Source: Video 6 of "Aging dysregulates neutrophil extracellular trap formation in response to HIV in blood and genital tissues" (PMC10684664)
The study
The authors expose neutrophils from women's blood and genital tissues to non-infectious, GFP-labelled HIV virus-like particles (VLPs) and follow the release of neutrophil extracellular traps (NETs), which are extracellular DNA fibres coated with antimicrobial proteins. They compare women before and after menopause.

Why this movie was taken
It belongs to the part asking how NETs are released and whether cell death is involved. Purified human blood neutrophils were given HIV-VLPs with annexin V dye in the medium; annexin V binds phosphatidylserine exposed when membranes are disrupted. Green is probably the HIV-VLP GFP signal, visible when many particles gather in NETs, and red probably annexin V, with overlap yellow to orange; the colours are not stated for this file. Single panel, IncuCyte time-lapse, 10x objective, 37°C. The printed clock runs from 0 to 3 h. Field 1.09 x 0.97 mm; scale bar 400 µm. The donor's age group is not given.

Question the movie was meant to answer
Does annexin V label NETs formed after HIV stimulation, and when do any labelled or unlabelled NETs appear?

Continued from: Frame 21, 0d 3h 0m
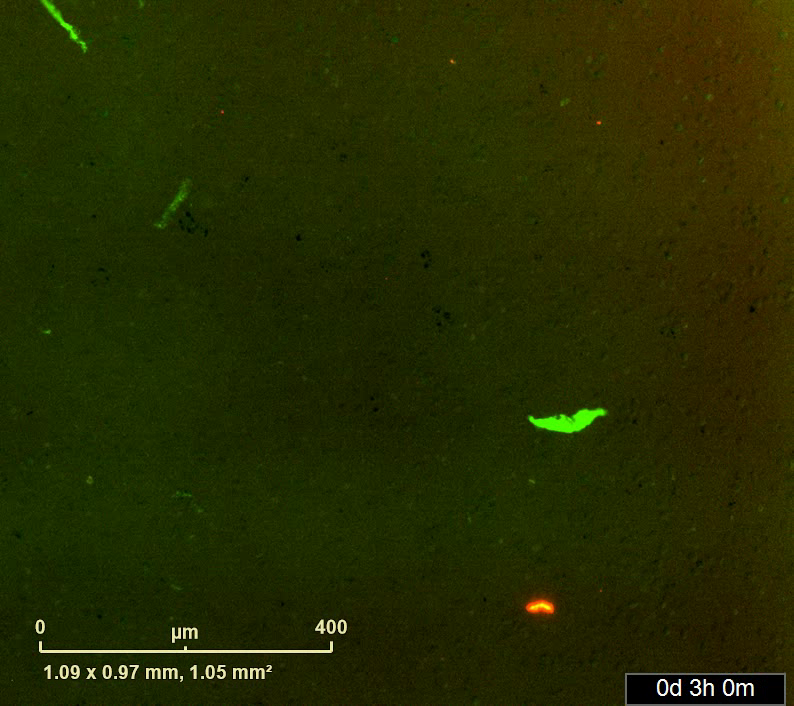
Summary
Neutrophils can trap virus on NETs, webs of extruded DNA and antimicrobial proteins, released by lysis or, in other work, by a faster route that can spare the cell. Here most neutrophils began without detectable phosphatidylserine exposure, apart from a labelled mass that floated away, and many single cells shifted position during the first tens of minutes. By 20 min a VLP-rich strand lay where a small cell group had been. By 35 min a second, about 80 µm long, lay beside the cluster of ten, and both then stayed anchored. At 1 h 5 min a shift of the field uncovered a VLP-rich mass just beyond its edge, which later shifts showed in the same place. A large VLP-laden body and a short sliver appeared at 1 h 10 min; the body had probably drifted and settled as a folded ribbon by 1 h 20 min. An unlabelled fibre reached in by 1 h 40 min, and an annexin V-positive body by 1 h 50 min. The larger structures then persisted to 3 h. The broad annexin V discs that came and went were probably floating particles out of focus, and widespread labelling of cells never appeared. No cell was seen extruding DNA, and VLP aggregates remain an alternative for every candidate NET.

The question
Partly. Annexin V labels a minority of the candidate NETs. Unlabelled candidates appear at 20 min (arched strand), 35 min (strand beside the cluster), by 1 h 5 min (edge mass), 1 h 10 to 1 h 20 min (sliver; mass, then ribbon) and by 1 h 40 min (edge fibre). The one large labelled candidate appears by 1 h 50 min and remains double-positive at 3 h. Spillover between channels could mimic the overlap, although the annexin V-bright mass at the start showed no VLP signal. The unlabelled strands therefore came first, but drift means that arrival does not date release. Without a DNA or NET-protein stain, the movie cannot confirm these are NETs, and missing annexin V does not prove that the source cells survived.

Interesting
First, the two early strands lose VLP signal at different rates: between 35 min and 3 h the thin curved one loses about 85% and the longer one about 44%. Even bleaching of both should not produce such a gap, so nucleases or proteases may be loosening the thinner NET and freeing particles; small focus differences could contribute. The ribbon and fibre are saturated, so their steady brightness says little. The fading is clear, its cause uncertain. DNase inhibition, a DNA dye and cell-free VLP controls would test it.

Second, the dark cluster of ten stays compact and unlabelled for three hours beside a strand, even in the first 20 min when many paler single cells shift. These may be resting neutrophils, but residual red cells, whose haemoglobin absorbs light, could look alike. That would weaken my use of them as evidence of neutrophil survival. Confidence is low; CD66b and CD235a staining would decide.

Third, only about a quarter of the small cell bodies keep within 4 µm of their place over the first ten minutes, against about 60% between frames after 50 min, and many lose their relief without gaining annexin V. They may crawl first and then adhere and flatten, an early activation sequence, although settling or a focus change is possible. Confidence is low; higher-magnification phase imaging with an actin dye, with and without VLPs, would test it.

